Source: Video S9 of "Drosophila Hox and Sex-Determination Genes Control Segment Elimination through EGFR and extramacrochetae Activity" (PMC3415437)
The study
Adult Drosophila females have a seventh abdominal segment (A7) and adult males do not. The authors film living pupae to ask what happens to the A7 precursor cells and which genes are involved. The adult abdominal epidermis is made by histoblasts, small diploid cells in nests on the left and right sides, which replace the large larval epidermal cells during pupal life.

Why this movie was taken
It follows the left and right anterior dorsal histoblast nests of A7 in a male pupa, with no added mutation, at about 38 to 44 h after puparium formation. Genotype: (p)esg-Gal4 UAS-GFP, which permanently labels histoblasts with GFP (green), so they stay marked after esg expression fades; larval cells are not labelled. Single panel. The view looks like a cross-section through the dorsal epidermis, but the caption does not say so. The methods give 10 min between time points for most movies, which does not fit 88 frames in 6 h, so the frame interval is unsure. No scale is given.

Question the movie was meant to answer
How do the position and arrangement of the labelled A7 histoblasts change, if at all, during this period?

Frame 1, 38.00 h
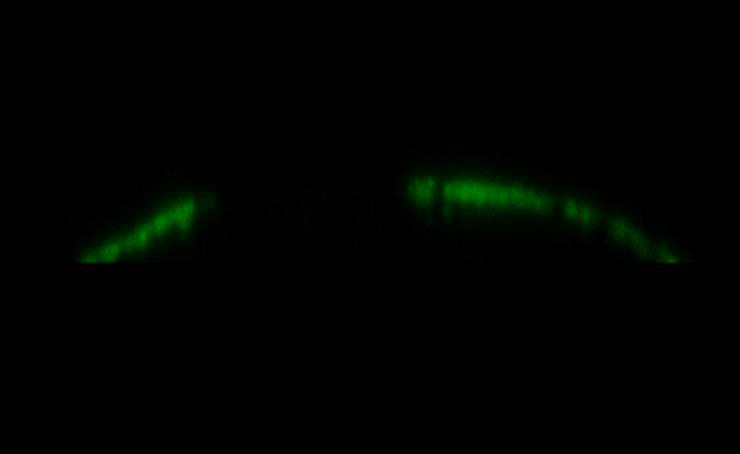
The adult abdominal epidermis is built by histoblasts, small diploid cells that divide during pupal life and spread from nests on each flank. In other abdominal segments, the large polyploid larval epidermal cells die and are extruded basally as histoblasts advance, until the left and right sheets meet at the dorsal midline. Adult males lack A7, so its histoblasts must depart from this programme somewhere: they might divide too little, die, leave the epithelium, or be absorbed into a neighbouring segment. Because the GFP label is permanent, it follows the cells even after esg switches off, although cells that die or leave the imaged plane would still be lost from view.

At 38 h, male A7 still has substantial histoblast populations on both sides, so the precursors have not been eliminated by this stage. Each nest forms a thin band along the curve of what is probably the dorsal body wall in cross-section, as expected for cells still within an epithelium. The nests have not met: an unlabelled stretch separates them, probably occupied by larval cells, which carry no marker. Narrow unlabelled breaks interrupt one nest; these could be persisting larval cells or shadowing by overlying structures.

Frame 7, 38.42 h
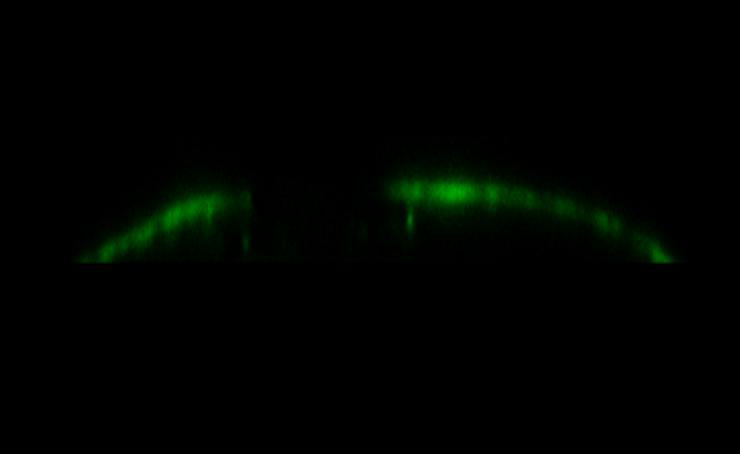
The two A7 histoblast sheets are advancing toward each other, so the male precursors still show the spreading typical of segments that persist. Both medial margins move toward the midline in small, steady steps, the left one led by a dimmer fringe, and the unlabelled stretch narrows by roughly a third. In other segments, migration and proliferation of histoblasts, coupled to extrusion of larval cells, drive this closure. The same is probably happening here, but neither divisions nor larval cells can be seen.

Small GFP-positive bodies also appear beneath both nests, and briefly beneath the unlabelled gap, mostly changing or vanishing between time points. They could be histoblasts leaving basally, basal protrusions, or haemocytes carrying engulfed GFP; the one under the gap, away from either sheet, fits a mobile cell best. The bands stay thick, so bulk loss has not begun.

The earlier breaks shift or close within minutes, which favours passing shadows over persisting larval cells.

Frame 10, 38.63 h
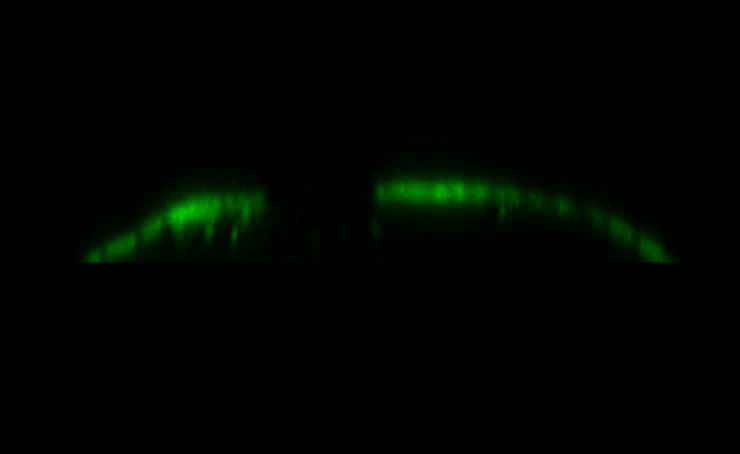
The two A7 sheets continue to close on the midline, but less evenly than before. The left margin advances early and then holds, while the right creeps forward, so the unlabelled stretch narrows by about a further fifth. The dim leading fringe of the left sheet is briefly set apart from the main band, then joins it as labelled cells fill in behind. Leading histoblasts probably advance between larval cells and the rest catch up as those are removed, though a passing shadow could also make the break.

More GFP-positive material now lies beneath the left sheet: several short columns, some continuous with its basal face and at least one separate. Attached columns fit basal protrusions or cells beginning to leave better than free haemocytes. The right sheet's earlier body is gone and another appears farther laterally, so turnover there remains fast. Neither band has thinned overall, so if histoblasts are being extruded, the loss is still minor.

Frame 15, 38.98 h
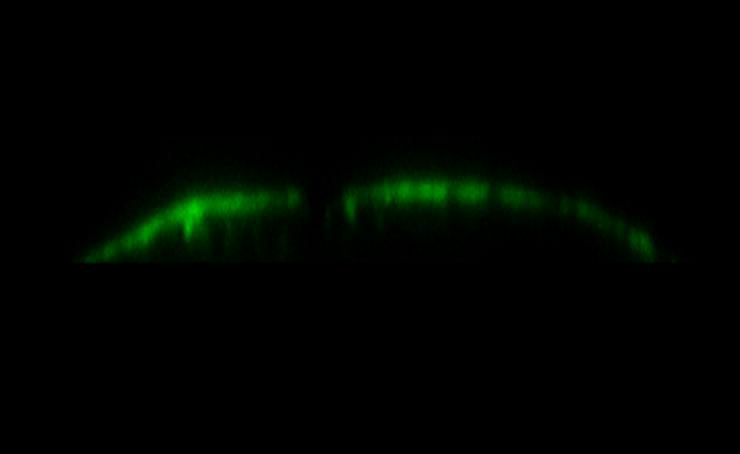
The two A7 histoblast sheets are now closing faster and from both sides: the unlabelled stretch between them shrinks by about 60% in some 20 min. The left margin advances steadily, while the right holds briefly and then catches up, its front led by a dimmer fringe like that seen earlier on the left. Its lateral end also shifts medially, so this sheet is partly moving as a whole as well as spreading. The last larval cells at the midline are probably being extruded basally as histoblasts take their place, as in other segments, although they carry no label. So male A7 does not seem to fail by lack of histoblast migration.

Beneath the left sheet, one basal bulge stays in roughly the same place and sharpens into an attached column. This fits a cell starting to leave, or a haemocyte against the epithelium. Separate bodies, including those below the gap, still come and go within minutes, as mobile cells would. Neither sheet shows clear loss.

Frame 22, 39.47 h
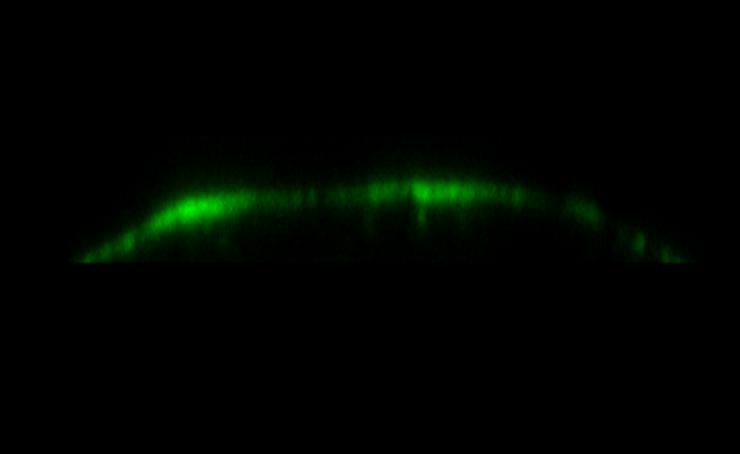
The left and right A7 histoblast sheets now meet at the dorsal midline, so the labelled male precursors can bridge it as they do in segments that persist. The last unlabelled stretch fills with faint GFP over about 15 min and then stays bridged, probably as the final larval cells are lost. The join is much dimmer than the flanks, and part of the left sheet's medial portion has dimmed too. Leading cells may be stretched thin or sparse there, though shadowing could contribute.

The attached column beneath the left sheet shrinks, broadens into a bulge and is gone by the end, while other columns appear beneath the right sheet. No cell can be followed out of the epithelium, so transient protrusions or haemocytes remain as likely as extrusion.

The right sheet stays patchy laterally for most of the interval, which could mean local thinning or cell loss. GFP reappears at its far lateral edge, but as separate material beyond a dark break; the sheet's former lateral end does not move back. More histoblasts have therefore probably come into the section from the flank behind a sheet that really had moved medially.

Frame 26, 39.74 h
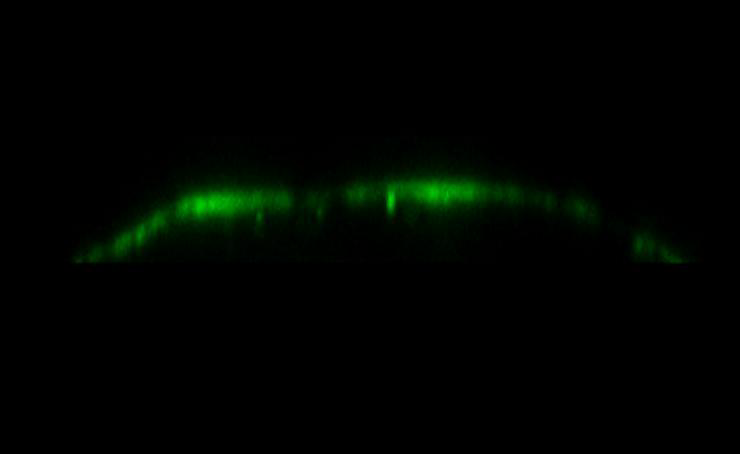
The A7 histoblasts are still consolidating the join at the dorsal midline. The denser parts of both sheets move closer to it, shortening the faint stretch between them by rather more than a third. On the left, this dense front gains most of its ground by the middle of the interval, then holds; the right creeps forward. The remaining stretch still has weak GFP and narrow, near-dark breaks. Sparse leading cells have probably bridged the midline ahead of the main population, perhaps around the last larval cells, though shadowing could also dim the join.

Basal columns now arise beneath both sheets. Most last only minutes, but a weak one under the medial left sheet recurs in nearly the same place, and a bright, sharp one appears late beneath the medial right sheet. These could be cells starting to leave, protrusions or attached haemocytes; none is seen detaching. A lateral break on the right stays put throughout, making a passing shadow unlikely there.

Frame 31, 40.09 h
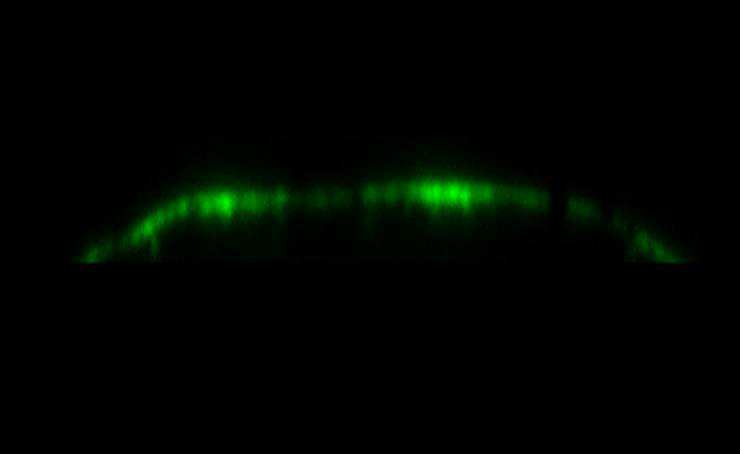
The two A7 histoblast sheets stop gaining ground at the dorsal midline although the tissue farther out keeps moving toward it. The denser margins even sit slightly farther apart than before, with faint, fluctuating GFP between them, so the sparse bridge is not yet being filled. Yet bright and dark features in both lateral sheets drift steadily medially. Cells flowing into a zone whose edge does not advance must be packing more tightly, leaving the epithelium, or moving out of the section.

On the left, the strongest signal contracts from a broad zone to a compact clump by mid-interval, then loosens slightly. On the right, the brightest region intensifies and its basal face turns uneven, with wedge-like bulges in each of the last three time points. Histoblasts may be crowding, elongating or beginning to sink basally here, but the bulges change position and none is seen detaching.

The sharp medial column on the right vanishes within minutes, but weaker ones recur close to its site. Another bulge persists under the lateral left sheet and narrows to a column. Such recurrence favours protrusions or departing cells over free haemocytes, without excluding attached ones.

The wide lateral break on the right partly refills with faint GFP, arguing against progressive cell loss there, while a narrower break medial to it persists.

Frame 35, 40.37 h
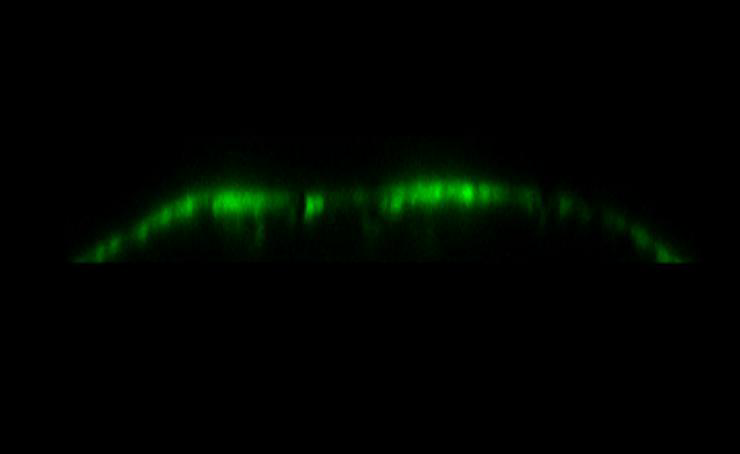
The A7 histoblasts still do not fill the dorsal midline; the bridge between the two sheets stays faint and fluctuating, and is almost unlabelled in places. Compact GFP-positive bodies now appear within it. One lies just medial to the right sheet, set slightly basally, and over the next two time points its apparent successor sits progressively closer to that sheet, ending as a slanting, basally displaced front. Another, brighter body is new at the left edge of the join in the last time point. These could be leading histoblasts rounding or sinking, or haemocytes carrying GFP; sudden appearance favours a mobile cell, but also fits uneven shadowing.

Two substantial lobes hang beneath the medial left sheet early on and are gone within one time point, leaving only faint columns, one of which is clear again at the end. The bulge under the lateral left sheet resolves without leaving a gap, making lasting cell loss there less likely. The right lateral breaks drift medially together with the labelled cells around them. They therefore behave as unlabelled cells or thin places within the epithelium, and show that the lateral sheet is still flowing toward the midline. Both main bands remain thick, so bulk elimination has not visibly begun.

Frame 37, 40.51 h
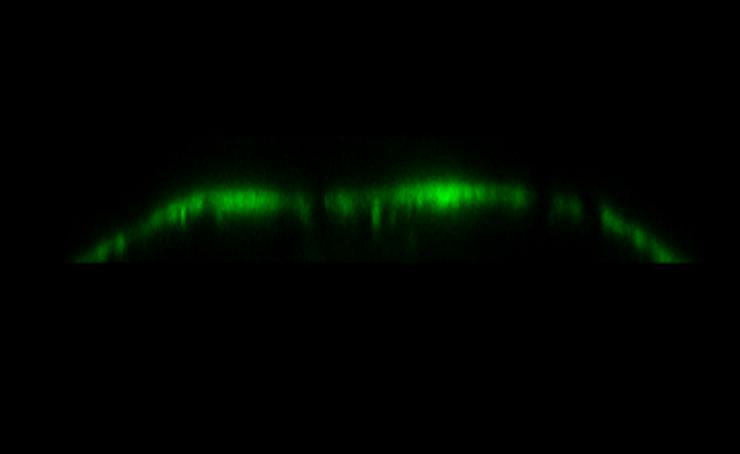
The A7 histoblasts begin to fill the midline bridge more evenly, mainly on its right side: faint GFP now runs almost unbroken from the right sheet across the formerly near-empty stretch, leaving one narrow dark break near the left sheet. The denser margins do not advance, so sparse cells are probably spreading or rearranging there, although changing shadows could contribute. The bright body at the left edge of the join is gone within one time point, which fits a mobile cell or uneven shadowing better than a settled histoblast.

Where the slanting right front lay, a basal column hangs beneath a labelled sheet at mid-interval, then largely fades. Closer to the midline, a short body lengthens into a sharp attached column. This resembles cells sinking or extending basally, but neither is seen detaching.

Laterally on the right, two breaks sharpen around a dim patch, and all three now lie nearer the midline than when the breaks opened. Fixed shadowing would not travel with the tissue, so unlabelled cells or local thinning within the moving sheet are more likely. Both main bands remain thick.

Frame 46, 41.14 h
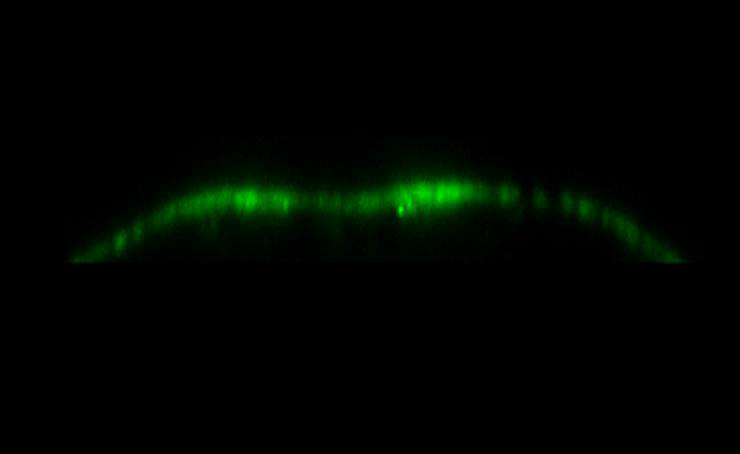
The A7 histoblasts now bridge the dorsal midline without a visible break. The dark break first widens and shifts rightward, reaching its broadest by mid-interval, then fills with weak GFP over the last three time points. The left sheet's dense margin also edges medially. Sparse histoblasts are probably spreading as the last unlabelled larval cells are lost, though the dim join could still be partly shadowed.

A cluster of basal columns hangs from the leading part of the right sheet for about 20 min and travels medially as it does so, faster than the lateral sheet behind it, before fading to a trace. A site that lasts and moves fits cells sinking one after another at an advancing front, or a migrating group of haemocytes, better than protrusions anchored in one place. Beneath the medial right sheet, a thin column thickens into a wedge, and a bright compact body then appears close by at the basal face. It could be a cell rounding up to leave, but it has not detached.

Laterally on the right, separate basal bodies come and go, probably mobile cells, while the outer break fills, the inner one narrows and both continue to drift medially. This weakens the idea of progressive thinning there; both main bands persist.

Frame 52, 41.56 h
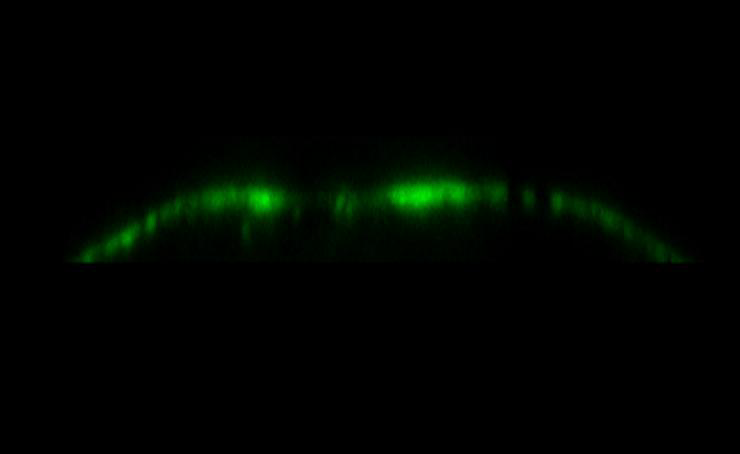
The A7 histoblasts lose the continuous midline bridge. GFP fades on both sides of the join, leaving a small labelled cluster isolated between two near-dark stretches. This cluster hangs basally where the travelling columns from the right sheet had arrived, and stays at roughly the same place for about 20 min, alternating between lobe, column and pair of prongs, then sharpens into a bright column and dims. Bridging cells may be gathering or sinking basally there, though an attached haemocyte or uneven shadowing could look similar.

The bright body beneath the medial right sheet vanishes within one time point, so it cannot be counted as an extruded cell. Further laterally, that sheet's brightest zone shifts medially, and a basal wedge forms and resolves beneath it.

The left sheet's strongest signal condenses near its medial edge. A faint body lies beneath it, apparently separate, in the last two time points; it could be a departing cell, but its detachment is not seen.

The right lateral breaks keep drifting medially with the patch between them, and the left sheet's internal features also move medially. Since neither dense margin gains ground, the cells delivered by this flow must be packing, sinking or leaving the section near the join.

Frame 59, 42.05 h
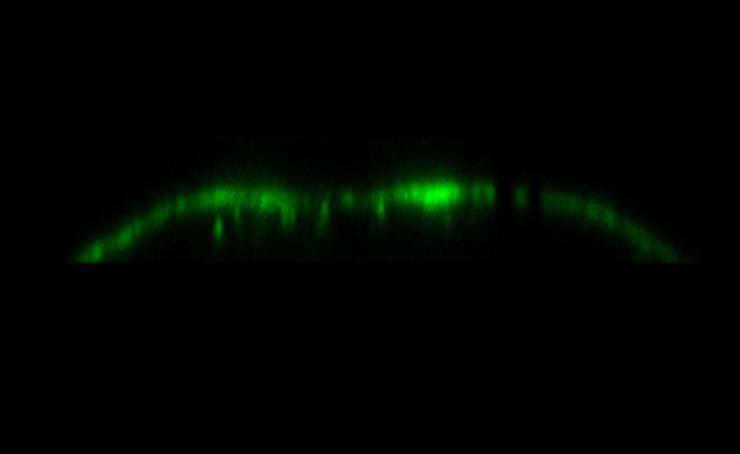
The A7 histoblasts re-form a weak bridge at the dorsal midline while the epithelium's basal side becomes busier, mainly on the left. Labelled material first fills the right half of the join, and the remaining dark break then shifts rightward and fills faintly. Given the earlier reopening, this bridge may not last.

The left sheet's compact medial clump sends down a wedge, then spreads and dims as a bright column appears more laterally. That column is gone by the next time point, but several others follow, and the interval ends with a row of columns from the left sheet to the edge of the right. One body below the left sheet is clearly separate and recurs at the same place; another column recurs just medial to the right sheet. Such clustering strengthens the case for histoblasts sinking or being extruded, though gathering haemocytes remain possible and no detachment can be followed.

The right sheet's dense zone narrows, while its lateral breaks and the patch between them drift medially together, suggesting local compaction. Both main bands persist.

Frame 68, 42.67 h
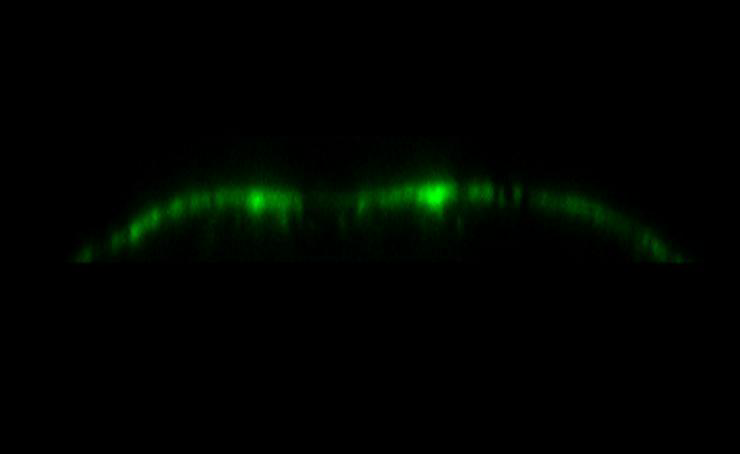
The A7 histoblasts lose the weak midline bridge again and concentrate into a compact clump on each side of it. On the right, the broad dense zone first sends down a short basal wedge, then contracts to roughly half its width. By the last two time points it is a bright clump with a bulging basal face. A smaller clump sharpens in the left sheet late on. The histoblasts may be crowding, elongating or beginning to sink basally, perhaps through local contraction; cells piling up in the plane would look similar.

The row of columns under the left sheet and join persists for about half the interval. Its members from either side of the join draw together near the left sheet's medial edge, then mostly fade, while the separate body is gone by the third time point. The left sheet shows no matching hole, but that does not argue against extrusion: neighbours normally close over a leaving cell, and tissue has been flowing in from the flank. Total GFP in the section also falls by about a tenth, as cell loss would predict, although bleaching or cells leaving the plane could do the same.

The right lateral breaks narrow, whereas the far lateral left sheet becomes patchy. Both main bands persist.

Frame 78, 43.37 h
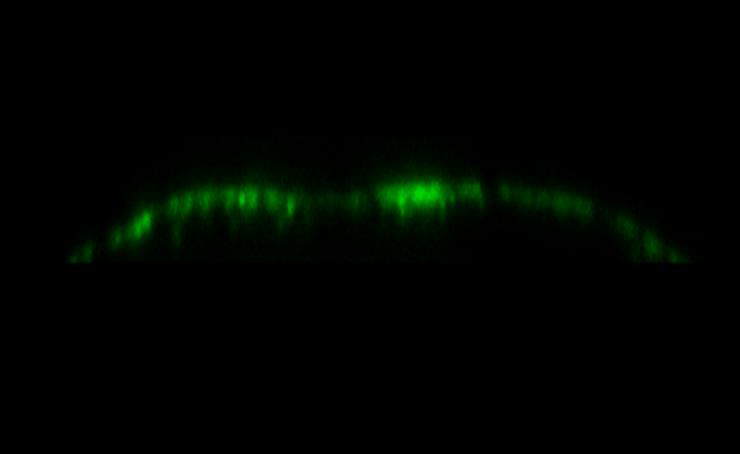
The A7 histoblasts undo the compact crowding of the last interval, spreading out again on both sides of the midline. On the right, the clump broadens medially within about 15 min into a dense zone roughly twice as wide, with an uneven, later sharply bounded medial edge. On the left, the clump holds at first, then disperses into a scalloped band. Such quick reversal weakens my earlier suggestion of local contraction leading into ingression; cells shifting position within the epithelium, or through the imaged plane, fit at least as well.

Basal columns keep changing. A bright slanting one at the left sheet's medial edge lasts two to three time points, while several under the right zone come and go without visible detachment. The midline join stays faint and fluctuating.

Laterally on the right, the isolated patch joins the more lateral sheet, whose edge moves medially toward one remaining break. This fits the medial flow already under way there. A new break opens farther laterally, so local thinning remains possible, but both main bands persist.

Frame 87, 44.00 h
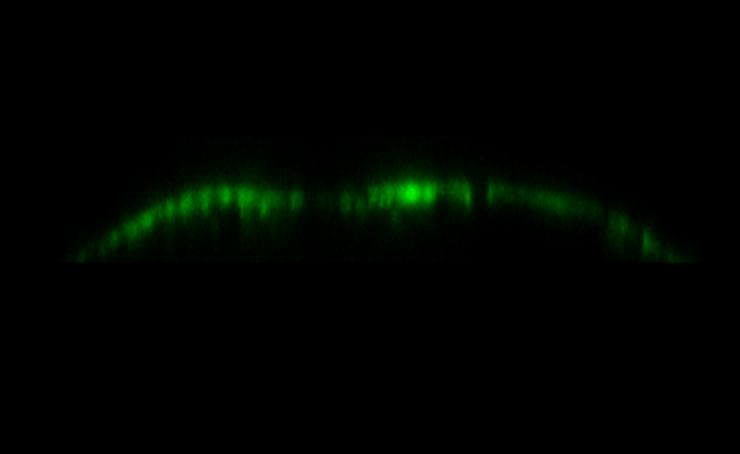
The A7 histoblasts close gaps within their lateral sheets, while the midline stays poorly bridged. On the left, the lateral breaks fill stepwise until the sheet is nearly continuous, so the far-lateral patchiness noted earlier was not lasting loss. Its medial edge gains slightly by mid-interval, then holds. On the right, the sheet keeps sliding medially, carrying the inner break with it at nearly unchanged width, while the outer break narrows by about half. The inner break has therefore travelled with the epithelium, as unlabelled or sparse cells would, rather than healing.

Beneath the right dense zone, a basal column briefly looks almost separate. A bright slanting wedge then forms nearby and is replaced by a rounded bright cluster within the epithelium. This fits a cell extending basally and recoiling, or cells shifting through the plane, better than completed extrusion. Most left columns also fade.

The join turns almost unlabelled, then regains small bodies beside the right sheet. By 44 h both sheets persist, but total GFP in the section is roughly a quarter below its level near 40.6 h. Repeated basal columns and continued inflow make piecemeal extrusion plausible, but bleaching or movement out of the plane could also lower the signal, and this view shows no bulk elimination.

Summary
Histoblasts spread medially from both flanks and replace larval epidermal cells. In other segments those larval cells constrict, leave the epithelium basally and die [PMC3314956]; here they are unlabelled, so their loss is inferred. From 38 to about 39.2 h, the male A7 sheets converge and bridge the dorsal midline with faint GFP, so the precursors can still migrate. From about 39.7 to 44 h the dense margins no longer close on each other and the bridge repeatedly weakens and re-forms.

The tissue does not stop moving when the margins do. Features inside the lateral sheets, including unlabelled breaks, keep drifting medially: on the right until 44 h, on the left until about 42 h. Cells thus flow toward a medial zone that does not advance. Total GFP in the section falls by roughly a quarter after about 40.6 h. Dense clumps form beside the join by 42.7 h and loosen by 43.4 h. Individual basal columns are mostly short-lived, but a cluster of them persists from about 40.8 to 42.3 h, travelling from the right sheet across the join. Some histoblasts are probably sinking or leaving basally, but haemocytes carrying GFP remain possible. Both sheets persist at 44 h, so most precursors have not been eliminated. Rates depend on the uncertain frame interval.

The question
The movie answers partly. It is clear on position: the two A7 histoblast populations start widely separated (38.00 h) and approach until faint GFP joins them (by 39.2 h), but their dense margins then stall, leaving a weak midline (40.37 and 44.00 h) while lateral cells go on moving in. Their arrangement also changes, from fairly smooth bands to uneven sheets with basal columns and separate bodies beneath them, best seen at 42.05 h. Continued inflow without advance, falling signal and basal columns together suggest that histoblasts leave basally one by one or in small groups, mainly near the midline, which could help remove the segment. A companion section with the same label, at about 42 to 50 h, supports this: rounded labelled cells hang from the basal face of A7 in clusters, loose ones lie below, and the epithelium later thins. In the present movie, however, no cell can be followed from epithelium to detachment. Bleaching could lower the signal, and this section cannot show movement along the anterior-posterior axis, including into A6.

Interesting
1. Medial flow continues while the front stalls and the midline bridge comes and goes. Cells may be lost at or near the join about as fast as they arrive. I am confident of the flow and moderately sure of the fluctuation, less of their cause; tighter packing or movement out of the plane would also absorb cells. Imaging junctions together with the GFP in whole volumes, in male A7 and in A6 or female A7, would allow the cells entering and leaving to be counted.

2. A group of basal columns lasts more than an hour and moves toward and across the midline faster than the lateral sheet. It could be histoblasts sinking in succession at the meeting front, or haemocytes migrating along the basal face. The companion section shows both hanging labelled cells and bright loose bodies, so my confidence that extrusion contributes is moderate. Mosaic membrane labelling with haemocyte and caspase markers would distinguish these, and p35 expression would test whether any extrusion needs apoptosis.

3. Dense clumps beside the midline form and disperse within about an hour. Inflow against a stalled margin, or transient contraction, could crowd cells without committing them to leave, but cells passing through the section could look the same; my confidence is low. Myosin and junction reporters in whole volumes, followed by laser cuts, would test for tension.

